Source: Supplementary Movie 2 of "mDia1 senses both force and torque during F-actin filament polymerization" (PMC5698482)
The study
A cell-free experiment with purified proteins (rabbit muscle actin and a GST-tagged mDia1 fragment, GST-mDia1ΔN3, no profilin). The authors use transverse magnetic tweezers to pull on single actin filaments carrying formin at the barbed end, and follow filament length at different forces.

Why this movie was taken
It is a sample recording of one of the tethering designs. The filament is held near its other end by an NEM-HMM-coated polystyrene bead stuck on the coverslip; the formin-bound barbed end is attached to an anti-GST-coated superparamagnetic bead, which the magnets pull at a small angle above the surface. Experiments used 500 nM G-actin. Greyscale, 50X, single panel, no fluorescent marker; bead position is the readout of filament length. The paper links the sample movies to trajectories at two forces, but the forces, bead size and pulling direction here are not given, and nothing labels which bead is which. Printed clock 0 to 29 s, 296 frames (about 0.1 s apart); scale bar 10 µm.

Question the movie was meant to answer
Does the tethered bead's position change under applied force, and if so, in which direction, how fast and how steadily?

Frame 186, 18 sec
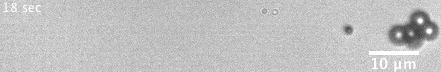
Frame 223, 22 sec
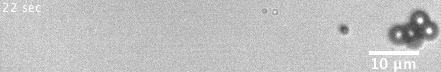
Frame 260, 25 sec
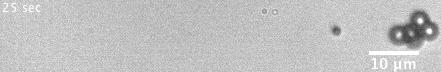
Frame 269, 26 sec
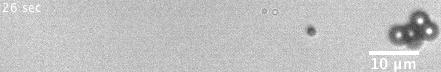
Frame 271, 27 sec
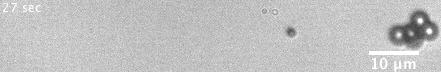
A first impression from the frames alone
Abrupt switch from slow to roughly twentyfold faster lengthening without a visible force step. The gap grows by only about 0.2-0.3 µm in 17 s, then by more than 2.5 µm in the next 8-9 s at 0.1-0.7 µm/s. The background does not mention a switch. At 500 nM actin a free barbed end should add only about six subunits per second, so normal FH2-gated growth cannot supply this rate, and sideways swings give no clear sign of a large rise in force. Candidates are sliding through NEM-HMM, release of a pinned or wrapped segment, sliding within an overlapping pair of filaments, or a fast formin state that would exceed the usual association limit. The last would be the most novel and is the least supported.

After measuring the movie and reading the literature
Faster filament growth follows a documented force increase
The bead does start moving about 16 times faster at 17 seconds, but the authors plot this very change as the moment they raised the pull from 0.8 to 2 piconewtons; only the last three seconds, with one sudden 0.6 micrometre jump before the tether breaks, are missing from their graph.

The first reader saw a real event but lacked the force record. The magnet log is not available to me either; the force step is known from the authors' own plot, not from the pixels.

In this one tether, the formin-bearing bead moves away from the fixed cluster at 14.5 nm/s until about frame 168, then at 238 nm/s until about frame 245, roughly 16-fold faster. Cluster drift accounts for about 0.09 µm of the slow phase and nothing at the switch.

The switch is not spontaneous. Supplementary Fig 6, captioned as this movie's trajectory, shows 20 nm/s at 0.8 pN changing to 221 nm/s at 2 pN. Its small rise, plateau, pause and final height match my trace. This is the finding's own refuting condition. The freed bead's drift, about 24 µm/s against 17±5 at 1.3 pN, suits nearly 2 pN at the end. Sideways fluctuations are a poorer witness: they suggest about 1.7 pN before and 2.7 after, and the last part of the slow phase already looks like the fast phase. One of the two other movies also accelerates at its plotted force step. Movie 3, the biotin-formin design the authors regard as mostly rotationally constrained, does not.

The reader's worry about the rate is fair: 82 subunits per second at 500 nM far exceeds a free barbed end. The authors discuss this, and sliding over NEM-HMM beads, themselves. How much of the 221 nm/s is growth cannot be tested here.

One remainder is not in print. The figure stops near 650 subunits; the bead goes on to 1236 by frame 262. That stretch holds 678 nm/s motion in frames 249-258 and one 0.58 µm jump in 0.2 s at frames 259-261, found by two trackers; the tether breaks 0.6 s later. No such jump occurs earlier in this movie or in Movies 1 and 3. A sideways shift at the same time looked like a moving anchor, but similar excursions occur in Movie 1, so I do not count it. The jump is seen; its cause is untested. A failing attachment is likeliest: slip and re-catch on the anchor bead, or loss of a second attachment, which the paper says happens rarely. The Discussion's statement that large stepwise jumps 'were not observed' does not hold for this unplotted stretch, but this is one event, just before rupture, and does not undercut the force response.

Verdict: observation confirmed; interpretation not supported; the switch is already plotted.

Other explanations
(1) Spontaneous switch at constant force: contradicted by Supp Fig 6, about 2%. 
(2) Force step, but a substantial share of frames 168-248 is sliding through NEM-HMM or peeling: about 30%, untested. For: uneven rate; 82 sub/s at 500 nM implies about 160 per µM per s; Cao et al. fit 1.5 per µM per s for mDia1 without profilin. Against: no jump >0.124 µm in this stretch; Movie 1, with no NEM-HMM, also accelerates with force; motion stopped after G-actin washout in Fig 2b (another tether; the wash also added phalloidin). 
(3) Tail, frames 249-267: failing attachment, about 70% together (slip and re-catch on the anchor about 40%; breakage of an extra attachment or second filament, which the paper describes as rare, about 30%). For: one jump, confirmed by two trackers, rupture 0.6 s later. Weak: a 0.33 µm sideways shift at the onset. It slightly exceeds the largest raw excursions earlier in this movie (0.29 µm) and in Movie 1 (0.30), there are only about 6-9 independent windows per movie, and I chose the windows after seeing the trace, so I do not rely on it. 
(4) Magnet or stage movement in the tail: about 20%; no matching cluster movement, and free-drift speed argues against a large force rise. 
(5) Fast growth through the whole tail: about 5%; about 0.58 µm is some 215 subunits in 0.2 s.

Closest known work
PMC5698482 (source, opened): same recording, same switch, forces stated; omits only the last roughly 3 s of tether. 
PMC5969902 (Cao et al. 2018, passages opened): mDia1 under tension in microfluidics; cites this paper as support for force-accelerated elongation; fits on-rates of 1.5 (no profilin) and 18.4 per µM per s; formin dissociates faster under force. Different pulling method, no NEM-HMM bead; no slip discussion in the passages read. 
Kubota et al. 2017 (not opened; known only through the source's Discussion): about 11 subunits/s at about 4 pN without profilin. 
PMC5524339 (abstract opening only): intermittent actin movement on mixed myosins; loosely related. 
Left as new: only the unplotted jump, one event.

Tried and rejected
Stage drift: about 0.09 µm over the slow phase, none at the switch. Focus and splicing: no change. Lateral-fluctuation force estimate: inconclusive, and frames 121-170 run against a clean step at 168. Sideways shift in the tail as evidence of anchor movement: repeated with template tracking (0.32 µm) but not clearly beyond raw excursions of 0.29 µm here and 0.30 µm in Movie 1, and chosen after the fact, so dropped as evidence. Width of frame 260 as a test of one jump against two: undecided (5.78 vs 5.68±0.17 px²). Large force rise in the tail: disfavoured by free-drift speed. Not runnable: magnet log, G-actin-free control and labelled filament for this tether; the authors sampled at 100 Hz, but the movie gives 10 Hz. Searches found no printed critique of slip in this assay; open-access titles and abstracts only.

